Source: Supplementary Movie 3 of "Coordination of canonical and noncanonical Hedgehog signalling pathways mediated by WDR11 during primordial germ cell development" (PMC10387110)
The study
The authors study primordial germ cells (PGCs, the precursors of eggs and sperm) and the somatic cells around them, in normal and Wdr11-deficient mouse embryos, in slice cultures and in co-cultures on fibroblast feeder layers.

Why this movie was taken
It is the wild-type feeder condition in a set of co-cultures that differ in feeder genotype. Single-cell suspensions of genital ridges from E10.5 StellaGFP+/+ embryos (wild type for Wdr11) were plated on wild-type NIH3T3/Cas9 mouse fibroblasts pre-treated with mitomycin C to stop them dividing. Green is GFP driven by the Stella promoter, which marks PGCs. The grey background appears to be a transmitted-light image of the culture (not stated). Single panel, confocal microscope, 37 °C. Frames were taken every 15 min; the total is given as 10 h in the methods and 16 h in the figure legend. No clock or scale bar is visible. The movie was identified from its number.

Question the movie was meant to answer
How do individual GFP-positive PGCs behave over time on a wild-type feeder layer, and how far does each one move?

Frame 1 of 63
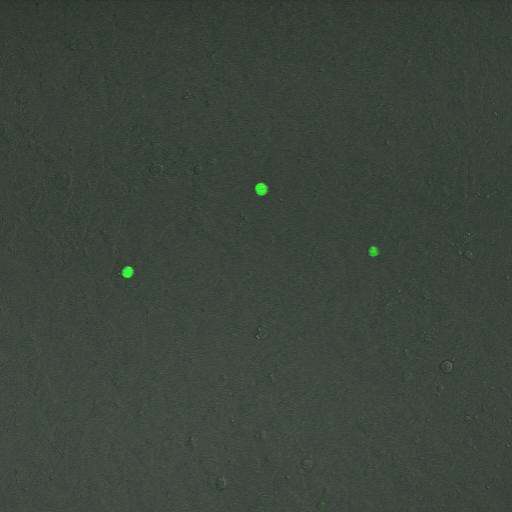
Mouse primordial germ cells at E10.5 are finishing their migration from the hindgut into the genital ridges, and here they have been taken out of that tissue to test how they move on a defined substrate. In the embryo, somatic neighbours supply KIT ligand, which supports PGC survival and motility (PMC3188585), and CXCL12, which helps direct them; in E7.5-E9.5 mouse tissue a migrating PGC keeps a mostly rounded body and extends long, actin-rich protrusions at its front (PMC12998503). The growth-arrested wild-type fibroblasts now stand in for that somatic support, offering adhesion and probably secreted signals, but no obvious built-in direction. The comparison with other feeders asks whether the fibroblasts' genotype changes PGC behaviour.

At the start, three PGCs express the Stella-GFP reporter, many cell diameters apart, so any early movement should be that of single cells. All three are round with smooth outlines and no visible protrusions, as expected of cells recently dissociated and not yet spread or polarised. One is smaller and dimmer, which could mean less GFP, a different focal height or poorer health. The fibroblasts are so flat that they give little contrast; the scattered GFP-negative round bodies are probably ridge somatic cells or dying cells. One frame cannot show whether the PGCs are attached or motile.

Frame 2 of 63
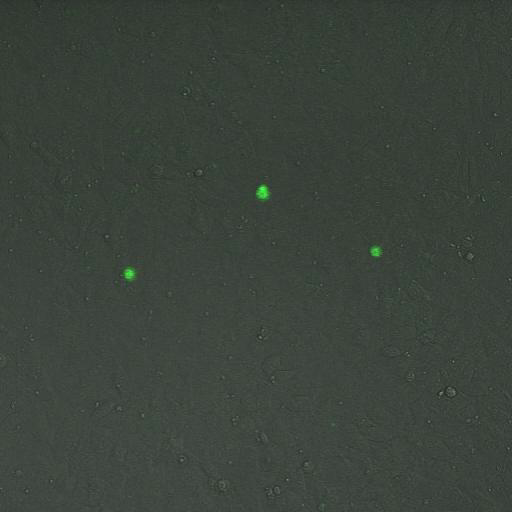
The PGCs have barely moved in this first 15 minutes, but the central one has begun to lose its round shape. It is now slightly pear-shaped, with a narrower end, which could be an early cortical bulge or protrusion: in other migrating PGCs, a locally weakened or polarised actomyosin cortex lets the cell surface push outward. One frame cannot separate that from a passive change in shape or a change in focus, and its position has not advanced with the narrow end. The other two PGCs remain roughly round.

All three shifted by only a fraction of a cell diameter, much as the nearby GFP-negative bodies did, so this is mostly drift of the field. The focus also changed, so the duller, patchier GFP need not mean lost reporter. By contrast, one GFP-negative round body moved about two cell diameters to lie beside a smaller one; it is probably loosely attached and carried passively. The PGCs' staying put hints at some attachment to the feeder layer, but does not prove it.

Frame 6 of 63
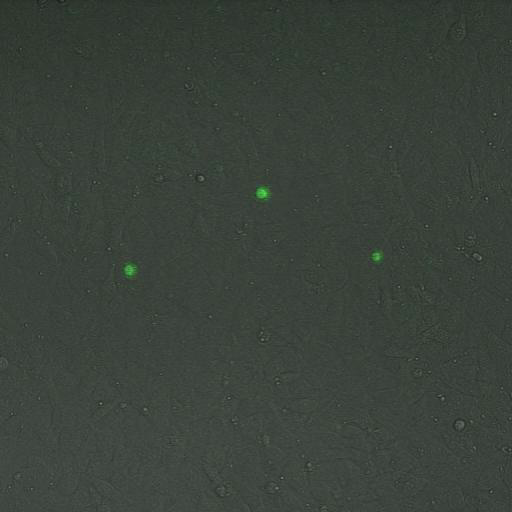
Over this hour the PGCs have not begun to migrate: they are staying in place, and the central one keeps deforming without committing to a front. Its narrow end is gone within one 15-minute interval, it is briefly stretched along a different axis half an hour in, and it is round again now, with almost no net advance. The earlier bulge therefore did not mature into a lasting leading edge. Such short-lived shape changes would fit cortical contractions or blebs without stable polarity, though rocking on a weak attachment could look similar.

The left PGC shifts about a third of its diameter late in the hour, against the slight drift of nearby bodies, so this may be a small movement of its own; the right PGC shows nothing clearly beyond drift. The mobile GFP-negative body made another two-diameter jump, away from its small neighbour, then nearly stopped. That supports loose attachment, and suggests the PGCs are held more firmly by the feeder layer.

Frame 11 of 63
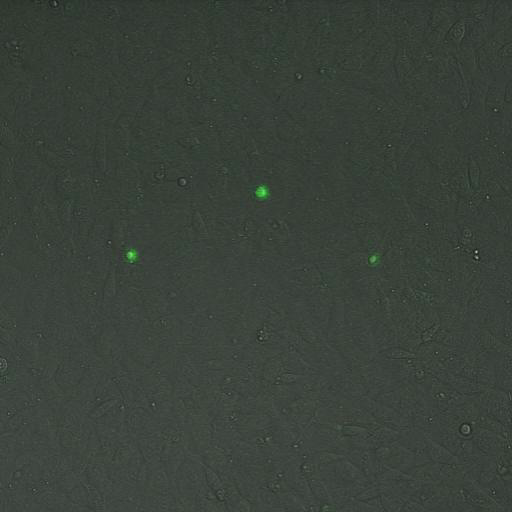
The left PGC is now the first to move clearly on its own. It advances in one direction through most of this interval, takes its largest step just before the end, and then pauses. Nearby stationary bodies drift slightly the same way, but after allowing for that it still gains more than half a cell diameter, which strengthens the earlier hint of motility. This steady, slow course differs from the large, irregular jumps of the loose GFP-negative body, which has again jumped toward its small neighbour. Active crawling, probably by actomyosin-driven protrusion and adhesion to the feeder, is therefore likely, although no distinct leading edge is visible and feeder movement could carry it.

The central PGC stays put, so a shared feeder layer does not make all PGCs move together; they may differ in adhesion or readiness. The right PGC's GFP signal has become smaller and oblong, with a slight shift in position. That could reflect rounding off the feeder plane, deformation or declining health; steadily falling GFP would favour the last.

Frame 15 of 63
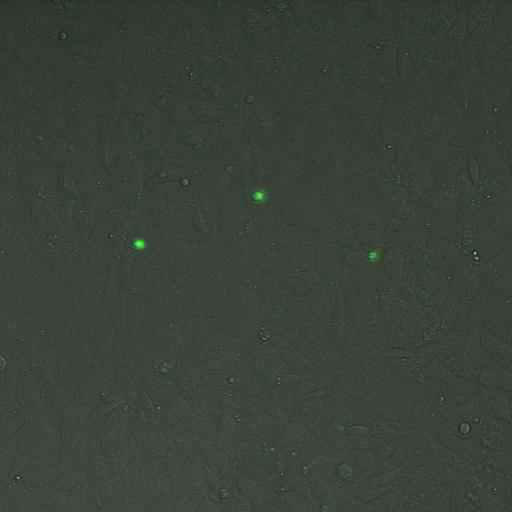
The left PGC keeps travelling in the direction it began, covering about one cell diameter this hour, but probably only part of that is its own crawling. It takes its largest step in the first 15 minutes, then slows. A tiny GFP-negative speck beside it shifts partly the same way, while bodies farther off barely move, so a local movement of the underlying feeder cell may be carrying both. Relative to that speck the PGC still gains roughly half a diameter, mostly in that first step, which fits a brief burst of protrusion and traction. Its GFP becomes more compact and bright, more likely from a change in focus or rounding than from new expression.

The central and right PGCs shift by no more than about a third of a diameter. The right PGC is less oblong again and its GFP has not steadily fallen, which weakens the idea of decline. A GFP-negative round body near the central PGC moves about four diameters along a fairly smooth path, so smoothness alone cannot prove active crawling.

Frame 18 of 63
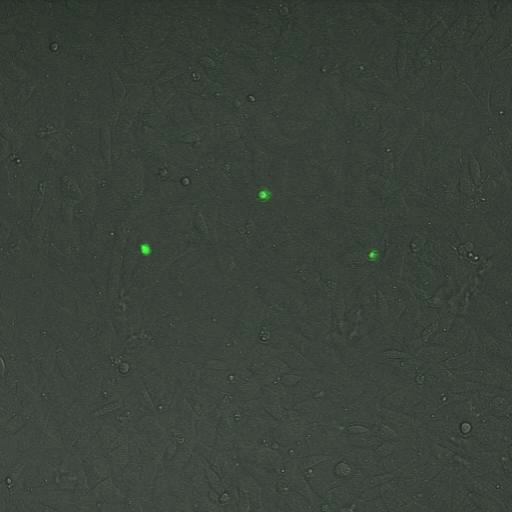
The left PGC changes course: it turns by roughly a right angle and sets off along a new heading, giving up part of its earlier advance while still gaining ground sideways. It covers a little over half a cell diameter in these 45 minutes, in uneven steps, while a GFP-negative speck two to three diameters away and the larger bodies farther off hardly move. The case that it is crawling rather than being carried is therefore stronger, although a flat fibroblast directly beneath the cell could still shift unseen. Its outline changes from wide to oblong, at first tilted roughly along the new direction of travel, which would fit a fresh round of protrusion and contraction. A turn this sharp suggests that polarity is being rebuilt on a new side rather than held by a stable front, and gives no sign of a lasting external direction.

The central PGC shifts about a third of a diameter, mostly in the first 15 minutes, then stops; that is too little to call migration. The right PGC stays put, and its GFP dims and then brightens into a compact spot, which a change in focus could explain and which still does not indicate steady reporter loss.

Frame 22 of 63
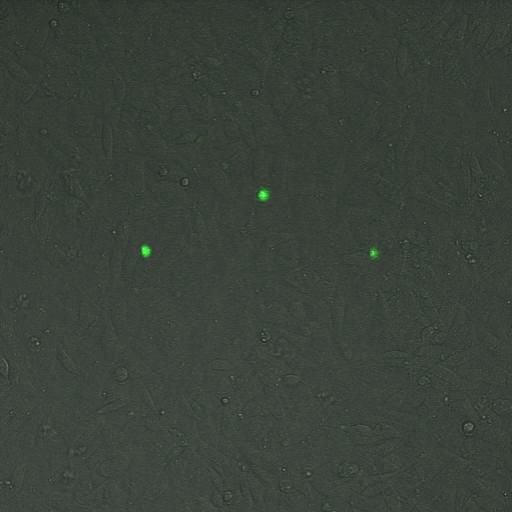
The left PGC has stopped gaining ground, so the heading it adopted at its turn no longer produces net movement. It advances further along that new course by somewhat under half a cell diameter in the first half hour, relative to a stationary GFP-negative body between it and the central PGC, then slips back most of that distance. Probably its protrusions still form but fail to hold or contract back; a local feeder movement could look the same. Its polarity therefore appears limited in time as well as changeable in direction, although an hour cannot distinguish a pause from an end.

The central PGC shifts about a third of a diameter in the first 15 minutes, stays there, then returns. Because it moves partly against the left PGC's advance, common field drift cannot explain both; both may be probing or rocking on local attachments. The right PGC stays near its place with GFP still visible, so it gives no sign of migration or reporter loss.

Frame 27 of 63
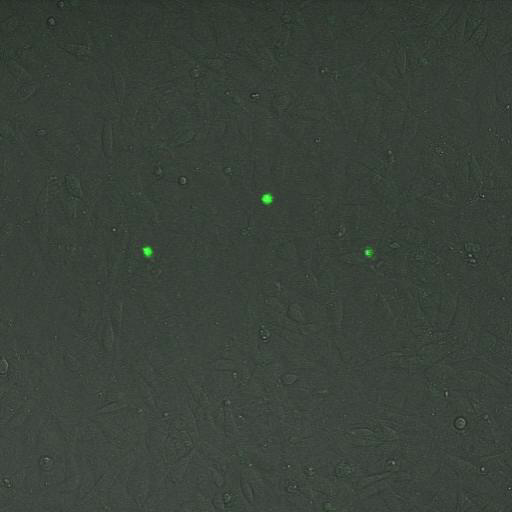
The PGC activity has shifted between cells: the central and right PGCs now make small moves of their own, while the left one stays nearly stalled. The central PGC gains about half a diameter against nearby stationary GFP-negative bodies over these 75 minutes, fastest in the first half hour. Unlike its previous excursion, it does not return. It stays roughly round with no distinct front, so short-lived blebs or weak traction are possible, but not shown.

The right PGC shifts about half a diameter, mostly in the last 15 minutes, in roughly the opposite direction, so common drift cannot explain both. The two end slightly closer, but still about ten diameters apart; that alone is no evidence of attraction. The right cell's move and persisting GFP further weaken the idea of decline. However, a distant GFP-negative round body glides a similar distance, so feeder movement or passive sliding remains possible.

The left PGC gains less than a third of a diameter, which favours a prolonged pause over a brief interruption.

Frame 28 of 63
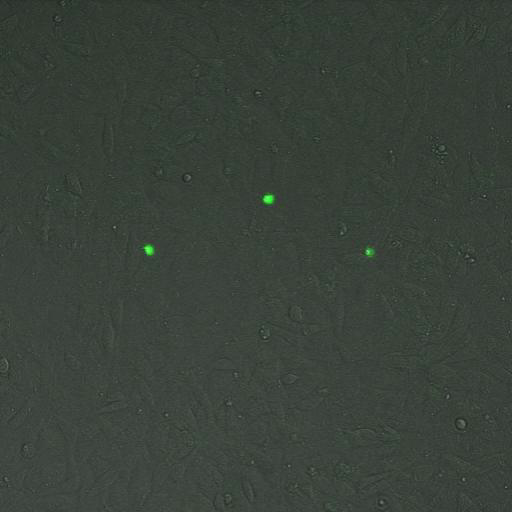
None of the three PGCs makes a convincing step of its own in these 15 minutes. Each shifts by only about a tenth to a fifth of a diameter in broadly the same direction, no more than field drift and focus changes could produce. The right PGC does not extend its recent move, which fits a brief burst or slip better than the start of sustained migration. The central PGC holds the ground it gained, as expected if it has re-anchored to the feeder.

The left PGC keeps a small pointed corner on one side, now slightly clearer. It could be a short protrusion or a retained attachment, but the cell does not advance toward it, so there is no sign of productive traction. Meanwhile, a GFP-negative round body between the left and central PGCs moves about half a PGC diameter while its neighbours stay put, so local sliding continues and small displacements alone remain weak evidence of crawling.

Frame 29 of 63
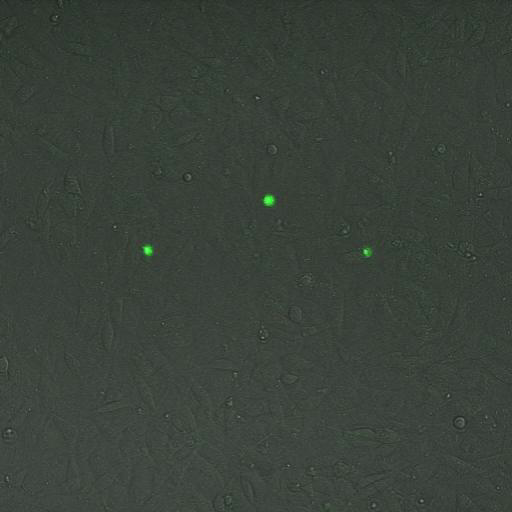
The PGCs remain in a quiet phase, with no convincing migration in these 15 minutes. The right PGC shifts most, by about a fifth of its diameter, in the direction of its earlier move. A GFP-negative body near it shifts about as far the opposite way while the focus changes, so this hints at slow continuation but does not show crawling. A faint, tapered profile, already present for more than an hour, lies beside it on the side it is moving toward. It is more probably a feeder cell that the PGC is edging along than a PGC protrusion, because it carries no visible GFP.

The central PGC becomes rounder without giving up its earlier gain, consistent with cortical tension rounding a cell that stays attached, although focus could contribute. The left PGC keeps its pointed corner but barely moves, so that corner still produces no net advance. A distant GFP-negative body appears to have slid about two PGC diameters, again suggesting that the PGCs are held more firmly than loose cells.

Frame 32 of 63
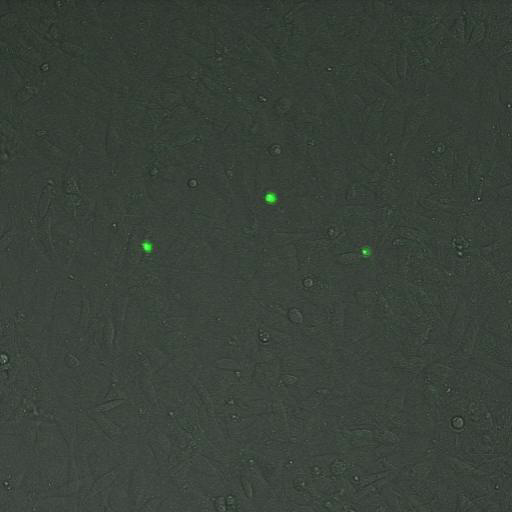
The left PGC may be ending its long pause. It shifts about a third of its diameter over these 45 minutes, mostly in the last 15, roughly toward its pointed corner, while a GFP-negative speck nearby barely moves. This qualifies my earlier reading that the corner produced no net advance: it could be a protrusion or adhesion now giving weak traction. One small step cannot distinguish that from local feeder movement or rocking.

The central PGC edges about a quarter of a diameter, without a lasting front, so it remains close to settled. The right PGC shifts even less. The tapered profile beside it is clearer but still lacks GFP, which supports a feeder cell, perhaps one the PGC contacts.

Two GFP-negative bodies near the central PGC moved half to one PGC diameter, mostly in the first 15 minutes while the PGCs hardly moved. That again fits PGCs held more firmly on the feeder layer than loose cells.

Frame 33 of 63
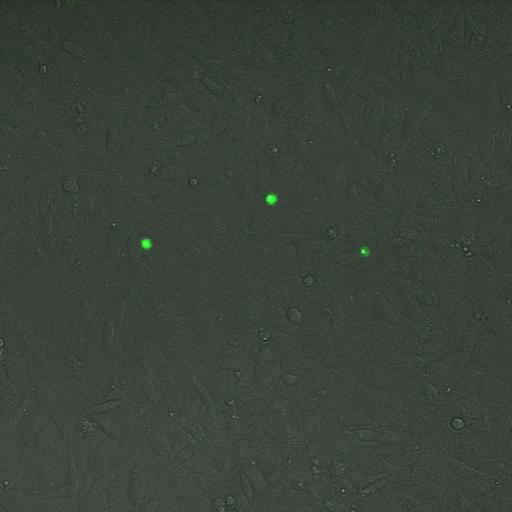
The left PGC makes another small move the same way as its last one, and this time its pointed corner is gone and the cell is rounder. It shifts about a quarter of its diameter toward the side where the corner was. The surrounding feeder texture and the nearby GFP-negative bodies move far less, so most of this step is probably its own. The sequence would fit a short protrusion being absorbed as the cortex contracts and the cell body catches up. The focus also changed, however, which could hide the corner, and two small steps do not yet establish renewed migration.

The central PGC moves about a fifth of a diameter, giving back a little of its recent gain. Rocking on a local attachment explains this better than travel. The right PGC edges slightly toward the tapered feeder profile, still within drift and focus uncertainty. Its GFP persists, so it shows no sign of reporter loss.

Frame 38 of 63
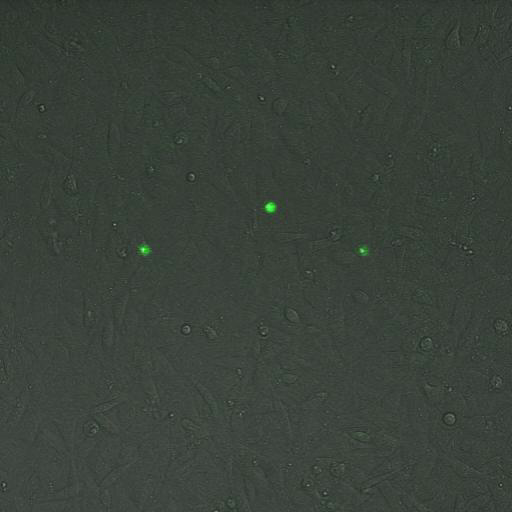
The central PGC is now advancing rather than rocking in place: over these 75 minutes it gains about two-thirds of its diameter in small, mostly same-direction steps. A GFP-negative body between it and the left PGC shifts slightly the opposite way, and the surrounding feeder hardly moves, so field drift cannot explain this. My earlier description of it as close to settled therefore looks premature. It stays nearly round with no lasting front, so weak adhesion with small protrusions is probable, but not seen.

The left PGC reverses: over the first hour it goes back about half a diameter, undoing the advance of the previous hour, and in the last 15 minutes it slips sideways by a further quarter. Its activity has resumed, but as an excursion and return rather than travel. For that hour it and the central PGC move roughly the same way; two cells cannot establish a shared cue, and feeder movement beneath each remains possible.

A grainy GFP-negative body appears about one PGC diameter from the left PGC in the last frame, just as that cell slips toward it. The left PGC's GFP is then dimmer around a compact bright centre, probably because it left the focal plane; early damage is less likely, but lasting loss would favour it. The right PGC stays put.

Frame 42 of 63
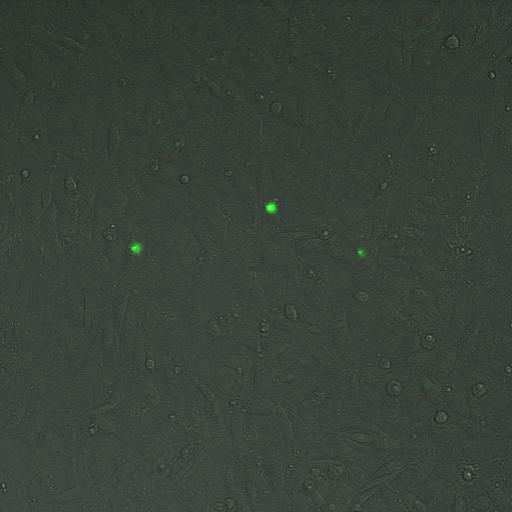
The left PGC travels again while the central one has stopped, so the movement they shared before was probably not driven by a common cue or drift. The left PGC has turned: it now extends the sideways slip it began at the end of the last interval, away from the central cell, and gains about 0.6 of a diameter after allowing for the slight drift of a nearby GFP-negative speck. It covers most of this in the middle half hour. That fits a new burst of protrusion and actomyosin contraction on another side of the cell, though no distinct front is visible. Its GFP stays near the level it fell to, neither recovering fully nor fading further, which fits focus better than progressive damage.

The central PGC rocks by less than a third of a diameter and keeps its earlier gain, as expected of a cell still anchored to the feeder. The right PGC barely shifts. Its GFP turns compact and bright midway, then drops by almost half within one 15-minute interval and stays smaller and dimmer over the last two frames. Focus remains the likelier cause of so abrupt a change, but a continued decline would reopen the question of health.

The grainy GFP-negative body ahead of the left PGC jumps about two diameters in the first 15 minutes, to lie beside the speck, while the PGC hardly moves, so the two are not firmly coupled.

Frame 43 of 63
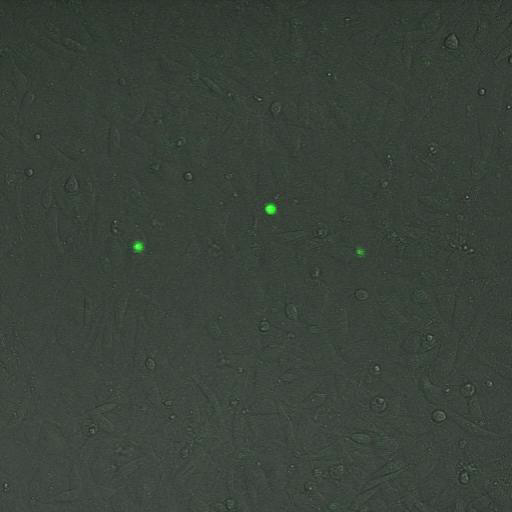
The left PGC's burst has ended, and it slips back about a quarter of its diameter, roughly reversing its recent heading. GFP-negative bodies just behind and ahead of it move at least as far in much the same direction, so none of this step can be credited to crawling. A moving feeder cell or local fluid flow could carry them together. Its rounder outline gives no sign of a front, though the central PGC also looks smoother, so focus may contribute.

The central and right PGCs stay within drift, still apparently anchored, while loose GFP-negative bodies beyond the right PGC slide up to about two PGC diameters. The right PGC's GFP remains dim and patchy even as the other two look sharper. It may simply sit at another height, but a decline in health stays open.

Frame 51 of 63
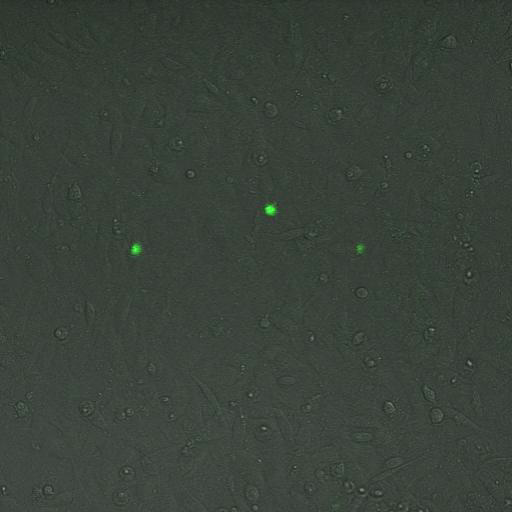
The left PGC is still active but no longer holds a heading, so its motility looks more like probing than directed travel. Over these two hours it shifts almost half a diameter away from the central PGC in the first 45 minutes, then drifts back and turns aside, ending only about a third of a diameter from its start. A GFP-negative speck nearby hardly moves, so some of this is probably its own. Protrusion and contraction that change direction would fit, although no front is visible and local feeder movement could contribute.

The central PGC shifts by about a quarter of a diameter and returns, as if rocking on its attachment. The right PGC stays within drift; its GFP remains dim but persists, so it does not show the continued decline that would favour failing health.

More GFP-negative round bodies are now visible, including one that appears near the central PGC within the last 45 minutes. Loose cells arriving, feeder cells rounding up, or a focus change could each explain them; division is unlikely in the mitomycin-treated feeders.

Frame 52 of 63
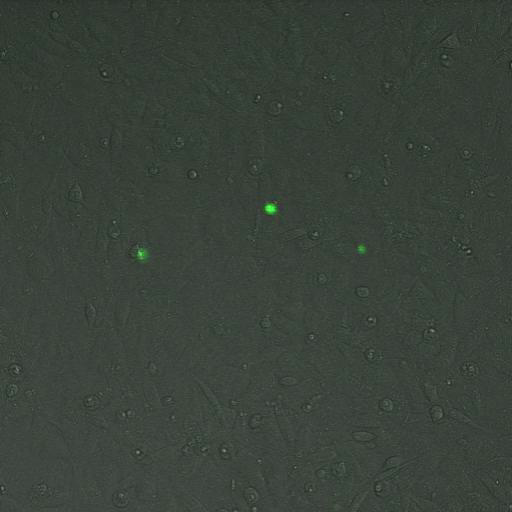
The left PGC has made its largest step in some time, just over half a cell diameter in 15 minutes, but this one may be a push rather than a crawl. A grainy GFP-negative round body now overlaps its trailing side, where none was visible before, and the PGC has shifted directly away from it. Nearby bodies drift only slightly, and not in the same direction, so field drift cannot explain the step. Several loose bodies elsewhere have vanished or appeared, so one probably slid in and lodged against the PGC. Contact could also trigger a protrusion on the opposite side, but no front is visible.

The left PGC's GFP is also dimmer and more diffuse, which fits displacement out of the focal plane; early damage is possible if it does not recover. Division is unlikely, because a sister cell should carry GFP too.

The central and right PGCs stay within drift, still apparently anchored, and the right one's GFP is small but persists.

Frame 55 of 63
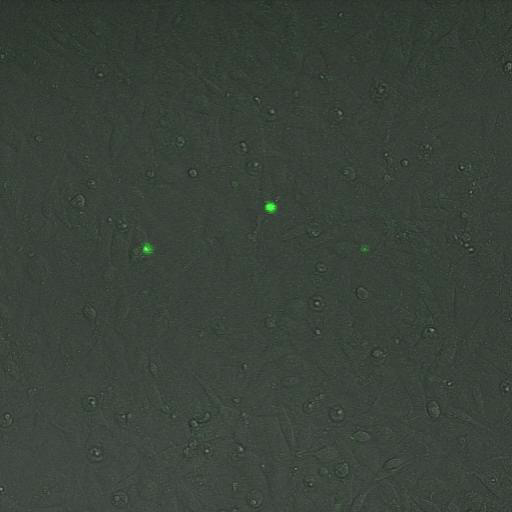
The left PGC keeps moving with its GFP-negative neighbour still at its side, but it turns by about a right angle, so a simple push straight ahead no longer explains its travel. It gains about another half diameter over these 45 minutes after allowing for slight drift, mostly in the first 15, then slows. The grainy body stays nearly in place and now abuts the PGC rather than overlapping it. Contact may have started the move, but the turn favours the PGC's own protrusion and traction, rolling around its neighbour, or a feeder cell shifting beneath it. Its GFP recovers a little and is more compact, which weakens my suggestion of early damage and supports a brief focus change.

The central PGC stays within drift, still apparently anchored while loose bodies come and go around it. A thin, straight GFP-negative process about two diameters long leads from its edge to a small branched end. It is more probably the edge of a feeder cell that the PGC sits on than a PGC protrusion, although so thin a protrusion might hold too little GFP to see. The right PGC also hardly moves, but its GFP shrinks and dims over the last two intervals while the central one stays bright. That rules out a general loss of signal. It could be leaving the focal plane, as before, though declining health becomes a stronger possibility if the signal does not return.

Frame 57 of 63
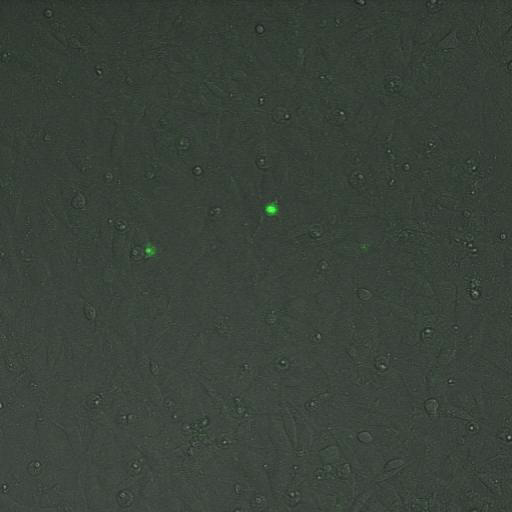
The right PGC is now the cell in question: its GFP fades step by step, losing nearly half its peak brightness over this half hour and ending as a faint trace, while the central PGC stays bright. This extends the decline in the last note, so failing health, with reporter leaking from a damaged cell, is a stronger possibility. Slipping above or beneath a feeder cell and out of the focal plane could look the same, and the signal has recovered before. It hardly moves, so it has not crawled away.

The left PGC's move is dying out. It shifts about a fifth of a diameter, slightly widening its distance from the GFP-negative round body at its trailing side, which keeps its place. The two cells are now almost edge to edge rather than pressed together. Its GFP ends patchier around a compact centre, probably from focus or deformation.

The central PGC remains within drift, still apparently anchored while loose GFP-negative bodies shift around it.

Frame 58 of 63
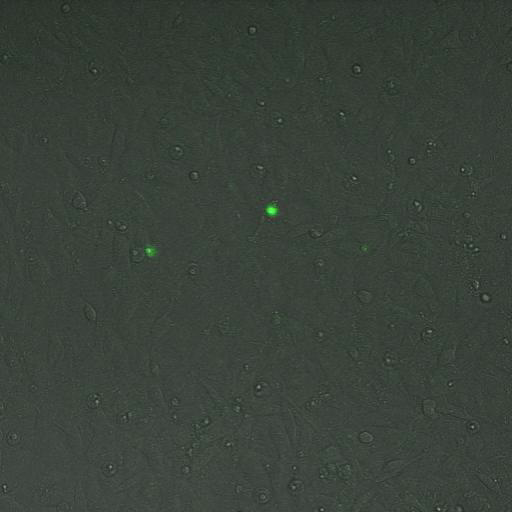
None of the three PGCs migrates in these 15 minutes. None shifts by more than about a tenth of a diameter, and the right one does not measurably move, so drift and focus can account for it all. The left PGC's burst has therefore stalled, and it still lies close against its GFP-negative neighbour. Neither cell pulls away, which would fit a light adhesion between them or each being held separately by the feeder.

The right PGC's GFP has stopped fading: it is still faint but slightly more compact. That argues against rapid, complete reporter loss through a ruptured membrane. The change is small enough to be focus, so a cell slowly failing and one sitting out of the focal plane both remain possible.

The central PGC stays bright and round, with small GFP-negative grains at one edge that are probably attached debris rather than a protrusion. Loose round bodies have appeared and vanished between the stationary PGCs, again suggesting that the PGCs are more firmly held.

